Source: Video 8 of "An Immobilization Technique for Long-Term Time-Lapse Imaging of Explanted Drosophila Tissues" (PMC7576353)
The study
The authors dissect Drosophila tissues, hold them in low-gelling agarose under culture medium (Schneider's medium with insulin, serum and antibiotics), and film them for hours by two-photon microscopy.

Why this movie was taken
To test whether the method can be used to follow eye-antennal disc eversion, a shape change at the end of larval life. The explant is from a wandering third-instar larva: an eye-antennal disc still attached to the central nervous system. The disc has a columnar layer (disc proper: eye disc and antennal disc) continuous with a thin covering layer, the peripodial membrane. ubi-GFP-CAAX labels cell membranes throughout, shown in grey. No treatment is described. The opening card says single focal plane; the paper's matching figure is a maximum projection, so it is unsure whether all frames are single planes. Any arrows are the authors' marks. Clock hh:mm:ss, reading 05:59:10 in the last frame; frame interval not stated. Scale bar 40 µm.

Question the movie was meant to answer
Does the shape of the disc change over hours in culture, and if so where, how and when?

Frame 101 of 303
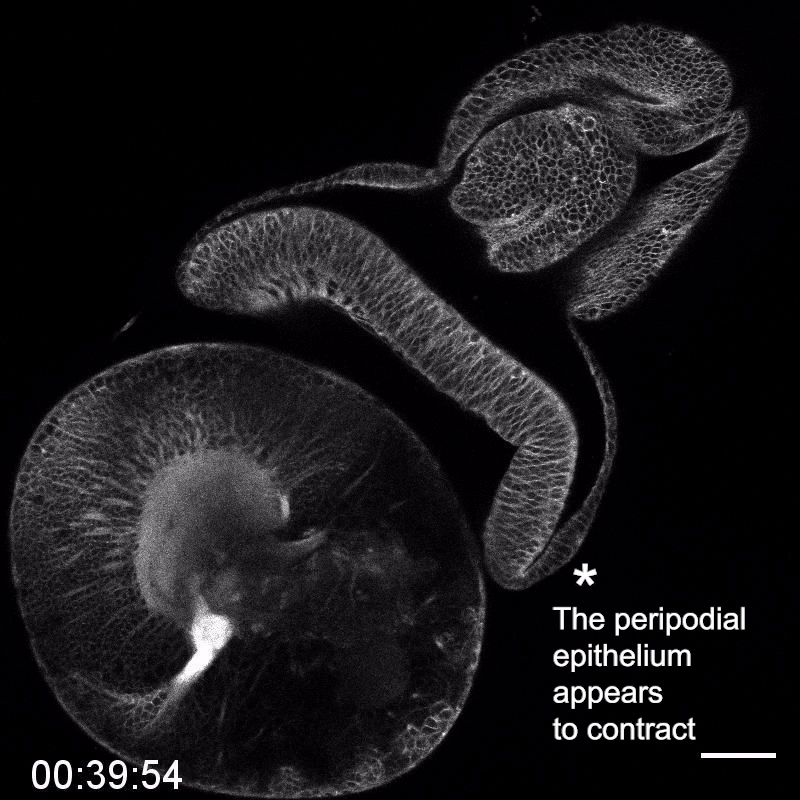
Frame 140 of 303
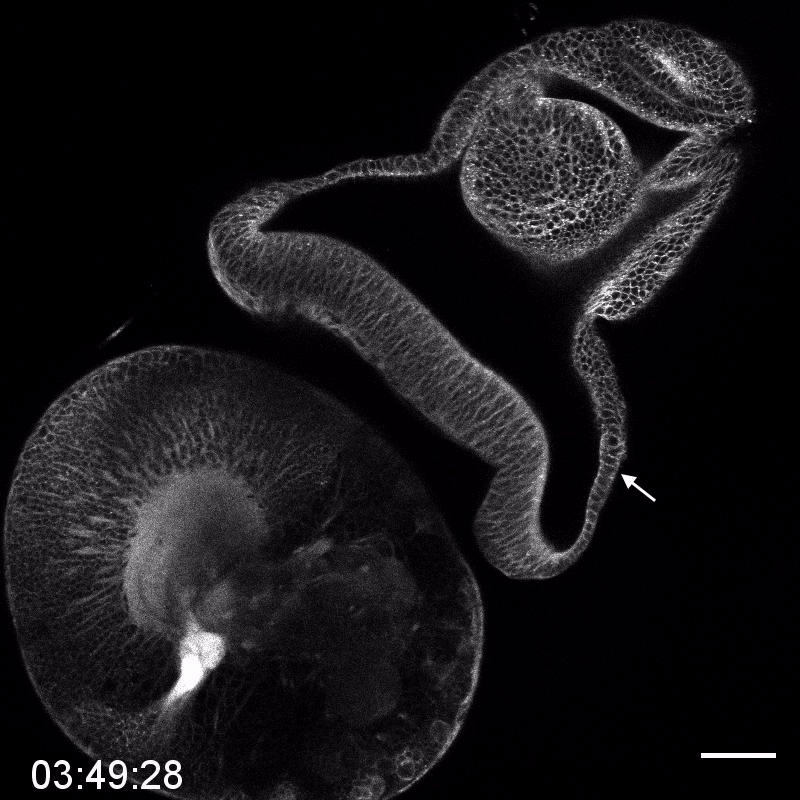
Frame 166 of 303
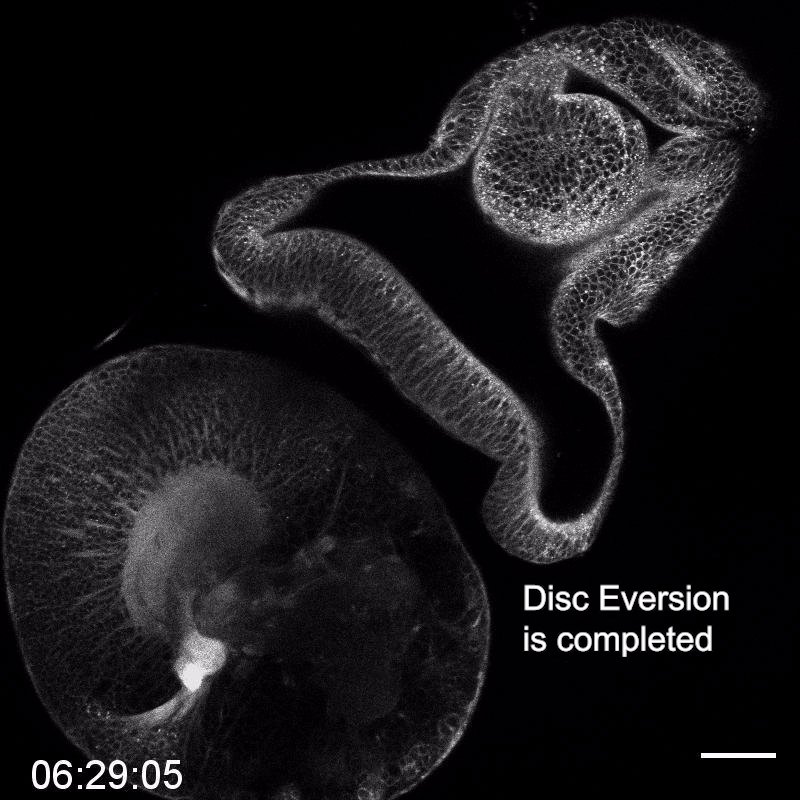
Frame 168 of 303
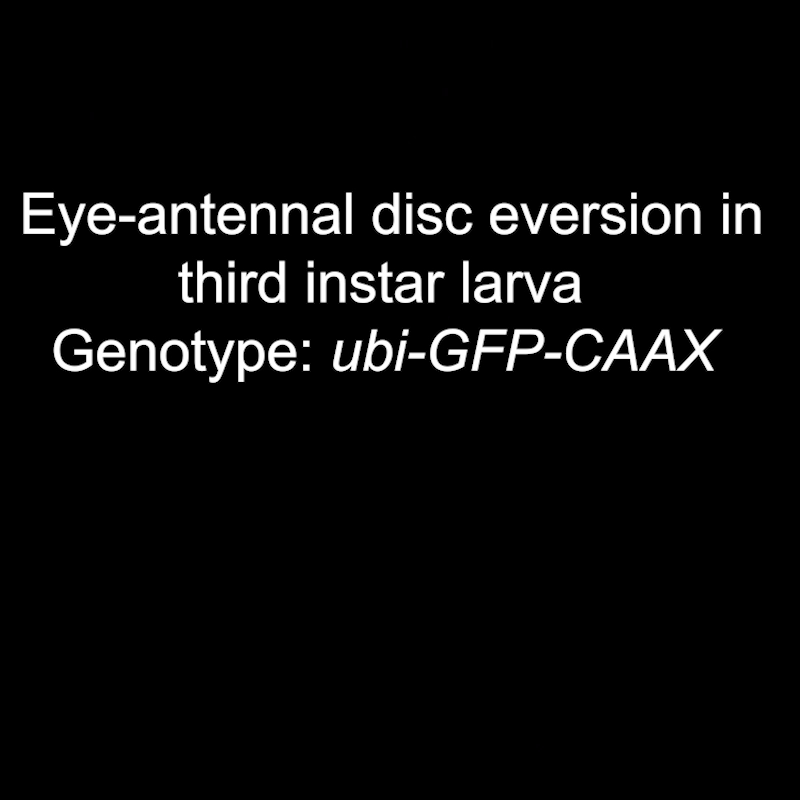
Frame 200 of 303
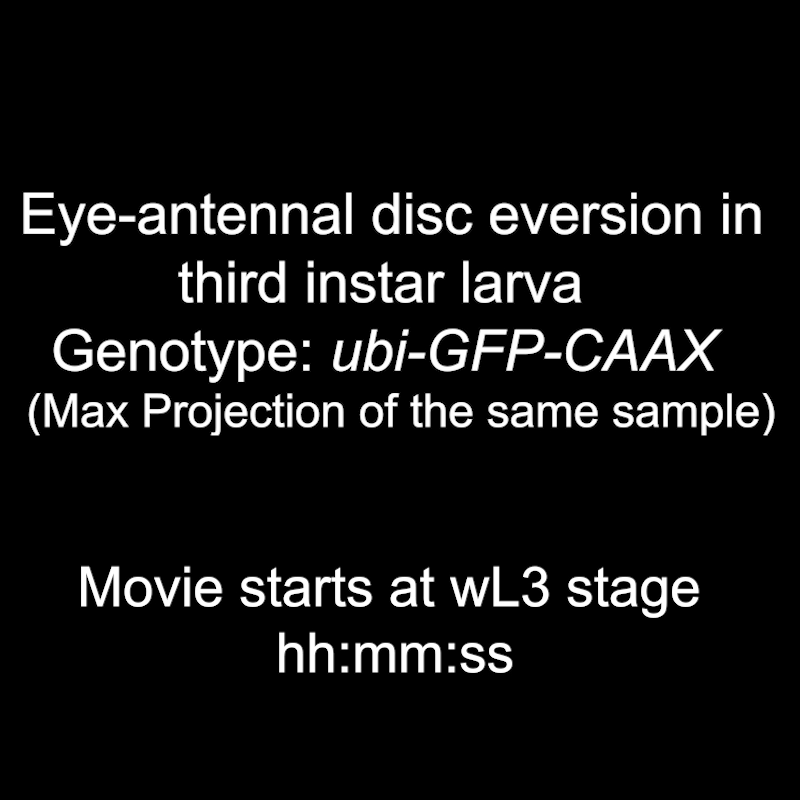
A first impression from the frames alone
Peripodial thickening travels: tall cells advance from the eye margin toward the antenna and leave a thin sheet behind. Seen: the short wedge of taller cells at the margin at 01:29 lengthens along the span by 03:09-03:49. By 04:49-05:39 the span next to the eye is thin again and the thick part lies against the antennal fold. Known: peripodial contraction by myosin II precedes opening in leg discs. A static or sheet-wide contraction would not predict a moving zone with a trailing thin region. Inference: either a wave of cell shortening with recovery behind it, or bodily sliding of marginal cuboidal cells toward the antenna. Oblique sectioning may exaggerate the thickness.

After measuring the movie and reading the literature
Thick cells slide across as the disc everts
In one cultured fly eye-antennal disc, a band of thicker cells at the rim of the eye disc moves toward the antenna with a thin sheet behind it as the disc turns itself out, and the cells themselves slide that way, although sliding explains only about 60% of how far the rear of the band advances.

The covering layer of the eye-antennal disc is usually drawn as a passive thin sheet. Here a short band of taller cells sits where that sheet meets the eye disc, and the first reader saw it travel to the antenna leaving thin tissue behind. The question is whether cells move or only change shape in turn. The tests that would settle it, perpendicular reslices and a photoconverted patch, cannot be run on this file, and there is one disc.

The moving zone is real at one of the disc's two margins. The band is there from the first frame, ~12 µm tall. The span ahead thickens to roughly 10-18 µm by three hours, and a 6-8 µm region then opens behind it. Its rear edge advances 67 µm in the hour after 3.5 h, far more than reference drift of about 4-10 µm. One part of the description fails: the late thick mass at the antennal fold is a honeycomb, so the sheet is cut obliquely and cell height cannot be read. The other margin shows tissue rolling round the rim but no such zone.

The first reader left wave and sliding open. Texture in a narrow basal band, tracked forward and backward with a symmetric search, moved toward the antenna in 57-61 of 84 window-steps and away in 3-4; 15-19 were inconsistent. Cells therefore do not stand still. But sliding is not enough. Over eight steps the rear edge moved 70 µm and the tissue there 42-44 µm, and the edge outran tissue in five of eight. Flattening cells, a shifting section or lagging tracking could fill the gap. My earlier estimate of 2.6-fold shortening ahead of the zone failed the return test in the antennal half and is withdrawn. An optical-flow analysis that suggested little motion failed its own validation.

The projection shows the disc tilting, the main reason for caution. Contraction, myosin, matrix release and push versus pull are untested.

The authors' arrows follow the zone and their legend calls it contraction that pulls the eye disc. Figure 4 shows only schematics and projections; the supplement is a protocol. The nearest paper opened reports the retina sliding around the same fold when peripodial junctions or matrix attachment are lost, probably pulled by peripodial contraction; leg discs show related withdrawal. What is left as new is a live view of similar motion in an unmutated everting disc. It is a new case of a known kind, with a possible flattening front unproven.

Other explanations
1. Wave of shape change through stationary cells, as sole cause: ~5%. Against: 57-61 of 84 window-steps move toward the antenna. A wave or flattening component added to sliding: ~40%. For: the edge outruns tissue in 5 of 8 steps, ~27 µm unexplained.

2. Changing section plane as the main cause: ~20%. For: honeycomb outlines near the antenna; the maximum projection shows the disc tilting and its rim turning edge-on; one margin only. Against: from 2 to 3.5 h a single row of laterally bordered cells lies in the arrowed zone. As the cause of the final antennal thick part: ~85%.

3. Uniform contraction in place: ~5%. Against: thickening near the antenna and thinning near the rim differ in place and time. The relative motion of the antennal half is not reliably measured.

4. Retina pushing rather than sheet pulling: a rival about force, not motion; cannot be told here.

5. Drift, repeats or splices: ~2%. Repeats removed; reference drift is about 4-10 µm.

6. Culture or wound contraction: not excluded with one disc. PMC12180983 warns of it.

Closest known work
Nearest opened: PMC10084860 (passages). Same: eye disc with cuboidal margin cells, and the posterior retina sliding around the fold onto the peripodial side; the authors favour pull by peripodial contraction, and Rok knockdown suppresses it. Differs: a mutant larval phenotype deduced from fixed-stage comparison, lineage and collagen labels; no live eversion and no moving thick zone in the passages read. Left as new: similar tissue motion seen live in an unmutated disc during eversion, with a thick zone whose rear edge outruns the tissue, n = 1.

PMC6589077 (passages opened): leg-disc peripodial sheet lengthens, shortens, opens and retracts, with myosin-dependent withdrawal and detachment from matrix. Same: covering layer shortens in eversion. Differs: leg disc; no margin-born thick zone in the passages read.

PMC5042436 (passages opened): disc culture; no such description found. PMC12180983 (passages opened): culture protocol; contraction after peripodial scratching.

PMC7718746, PMC11637009 (search abstracts only): wing-disc eversion.

Milner et al. 1983, 1984, histology of cultured eye-antennal discs cited by the source: not found in the search, unopened, and the likeliest earlier description.

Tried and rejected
- Dense optical flow showed only ~10-25 µm motion near the rim and would favour a wave. Rejected: it recovered only 2.7-2.8 px of a 12 px shift on two of three test frames.
- Independent window matching: many peaks below or near its null 95% of 0.63; replaced.
- First smooth tracking had a search range biased toward the antenna (-64 to +32). Repeated with a symmetric range and time reversal: direction and edge shortfall held; the 2.6-fold shortening did not survive closure.
- Basal brightness peak jumps at 2.0, 3.99 and 4.16 h; only the run to 3.66 h, omitting 2.0 h, is cited.
- Trailing-edge readings at 5.49 and 5.99 h picked the rim and were discarded.
- Maximum projection cannot give sheet height.

